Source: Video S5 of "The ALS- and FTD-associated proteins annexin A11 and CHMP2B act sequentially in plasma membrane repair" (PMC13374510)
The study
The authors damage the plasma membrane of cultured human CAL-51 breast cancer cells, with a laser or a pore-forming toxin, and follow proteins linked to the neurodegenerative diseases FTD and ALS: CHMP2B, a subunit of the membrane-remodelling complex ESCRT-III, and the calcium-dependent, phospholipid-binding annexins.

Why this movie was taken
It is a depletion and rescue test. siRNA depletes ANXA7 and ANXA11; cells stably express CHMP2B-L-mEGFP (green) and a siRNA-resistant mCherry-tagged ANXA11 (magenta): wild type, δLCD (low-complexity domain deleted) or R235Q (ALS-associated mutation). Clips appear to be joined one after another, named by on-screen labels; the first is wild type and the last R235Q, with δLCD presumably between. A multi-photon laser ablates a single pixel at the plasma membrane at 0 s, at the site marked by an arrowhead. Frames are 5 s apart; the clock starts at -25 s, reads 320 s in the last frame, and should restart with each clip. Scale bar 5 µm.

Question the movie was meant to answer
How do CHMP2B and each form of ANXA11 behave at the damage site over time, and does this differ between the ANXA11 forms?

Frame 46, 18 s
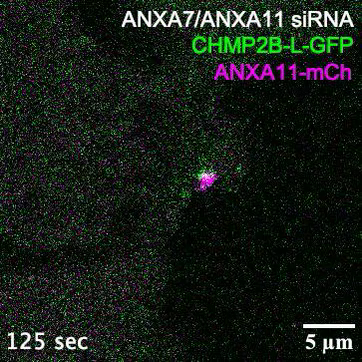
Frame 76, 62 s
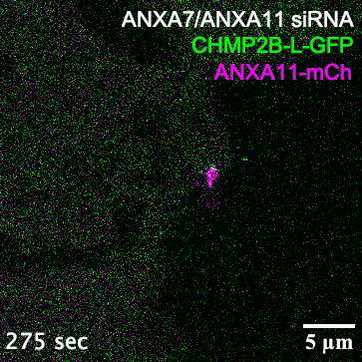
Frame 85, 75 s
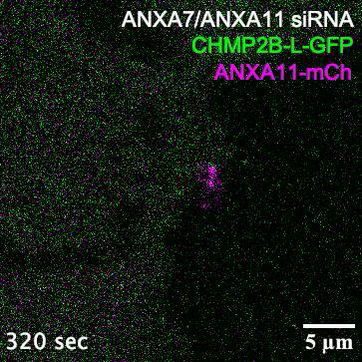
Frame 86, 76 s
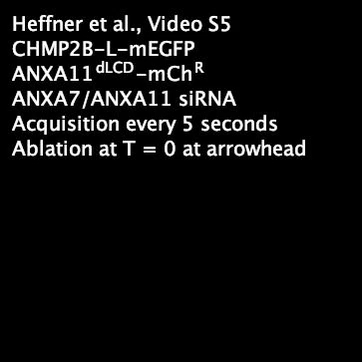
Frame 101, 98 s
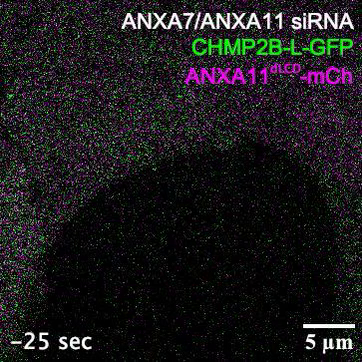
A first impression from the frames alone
The CHMP2B footprint is already larger in the mutant cells during early assembly. Seen: CHMP2B covers about 7 µm² at its widest with wild-type ANXA11, about 15 µm² with δLCD and about 21 µm² with R235Q. The R235Q band already spans 8-10 µm of edge at 45 s, before any difference in clearance could act. Wild-type ANXA11 had shrunk from a 3-4 µm patch to a spot of about 1 µm by 5 s, before CHMP2B arrived. Inference: early ANXA11 condensation may pull torn membrane together and so limit how much membrane later calls for ESCRT-III; late persistence could partly be a consequence of this larger load. Larger laser wounds in those two cells would look the same.

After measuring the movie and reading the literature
Mutant repair patches mostly diverge later, not early
After a laser wound, the repair protein CHMP2B ends up covering more membrane in the two single cells with faulty annexin A11 than in the one normal cell, but one of the two matches the normal cell for the first 40 seconds, so the movie does not show that annexin A11 limits the early damage zone.

What could not be tested comes first: S5 has one cell per ANXA11 form and no dye or membrane marker, so wound size, laser dose and the cause of any difference are untested.

When the plasma membrane is cut by a laser, annexin A11 gathers at the wound within seconds; about 20-25 s later the ESCRT-III subunit CHMP2B appears over a broad zone and draws in. The first reader saw a smaller CHMP2B zone with wild-type ANXA11 than with δLCD or R235Q, and proposed that early ANXA11 condensation limits how much membrane later calls for ESCRT-III.

The size ranking is seen in 2 of 2 mutant cells. Maximum areas were 11.4, 17.2 and 23.5 µm² for wild type, δLCD and R235Q, in the same order at three thresholds, with cytosolic GFP alike. Wild-type ANXA11 does condense to a compact spot before CHMP2B arrives, and the R235Q band is already 8-10 µm long by 45 s.

The early difference is seen in only 1 of 2. δLCD does not assemble at the wound, yet its CHMP2B area equals wild type at 25, 30, 35 and 40 s (5.9, 8.6, 10.0, 11.3 against 5.8, 8.5, 9.7, 10.4 µm²), as does the amount recruited. They part at about 45 s, when the wild-type patch stops growing. Clearance may have begun by then: VPS4A arrives together with CHMP2B.

Other movies are mixed. Against the idea, two annexin-competent cells have early CHMP2B zones as broad or broader, though faint, and an ANXA7/ANXA11-depleted cell contracts to a spot. Laser power was not fixed. For the idea, dense CHMP2B at 40 s is high in 2 of 3 annexin-deficient cells, and its maximum is larger in 3 of 3 than in 5 of 5 competent cells. That was found after the fact, across different experiments, and an uncertain scale bar could undo it.

The paper already says that CHMP2B begins broad and is focused with working ANXA11, and that in the mutants it is not focused and keeps accumulating (Fig 4G,H; Fig S4F). Its rescue curves are normalised to maximum, so early load is not shown. Wound-size-dependent ESCRT-III persistence is reported in C. elegans, and wound-edge constriction for annexins A4 and A6.

Conclusion: a true difference among three cells, early only in R235Q, best explained by variable wounds plus the reported failure of focusing and turnover. The causal inference is not supported. Absolute areas from all rescue videos against initial dye entry would settle it.

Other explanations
1) ANXA11 condensation draws membrane in early and caps the ESCRT-III zone (the reader's idea), about 15%. For: R235Q early; WT ANXA11 contracts to a spot by 5 s; dense-area pattern above; greater initial PI influx after depletion (text and Fig 3H), consistent with a larger or longer-open hole. Against: δLCD equals WT to 40 s; the depleted S4 cell has little dense CHMP2B at 30 s (0.9 µm²) and contracts to a spot; broad zones in annexin-competent cells. The contracting patch is a protein signal; movement of torn membrane is untested.
2) A separate R235Q-specific effect, about 10%. For: R235Q alone is early-large in S5. Against: n = 1. Fig S5B shows no clear excess of initial local SYTOX influx over WT by eye, although the traces overlap near zero and this is a weak test.
3) Display scaling or threshold artefact, about 3% as the sole cause. Cytosolic GFP levels near the wound are alike (32.5, 34.3, 32.5) and rank survives three thresholds.

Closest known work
Nearest: PMC13374510 (source, opened): same cells; CHMP2B broad then focused, with failed focusing and turnover in mutants. What is left as new is only an unreported measurement: absolute area over time in three cells, with δLCD equal to WT until 40 s.
PMC13762749 (opened, passages): in C. elegans epidermis ESCRT-III (VPS-32) depends on wound size, small wounds giving transient foci and large wounds persistent circumferential assemblies. It supports the wound-size rival in another system; the passages read contain no ANXA11 mutant test.
PMC13486606 (opened, passages): ANXA11 or sorcin depletion blocks ALIX and CHMP4B recruitment in U2-OS cells, the opposite direction (different subunit and cell type).
PMC5696365 (opened, passages): annexin A4 curvature and A6 constriction pull wound edges together; not ANXA11, and no ESCRT-III area in the passages read.
PMC6491720 (abstract only): ANXA7 needed for ESCRT-III assembly at wounds.

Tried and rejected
Thresholds at 4 SD, 25, 40 and 1x cell level: order of maxima unchanged. Duplicate and splice check: acquired frames are distinct; only title cards and black gaps repeat. Frame-0 areas discarded (arrow overlay; whole-field brightening in R235Q). 4 SD areas in S4 and S2 are inflated by edge movement and cytosolic changes and were not used for ranking. The broad S3 ANXA11 zone is faint: its dense area is only 2.6 µm² at 40 s, so it shows wide spread, not large load. For S2 and S4 the on-screen bar is unlabelled and taken as 5 µm from the video legends, while Figs 2 and 3 quote 10 µm, so those areas could be 4-fold too small. S1 WT was viewed only (small focal spot beside other green puncta). Length values above about 10 µm in S5 come from scattered noise specks.

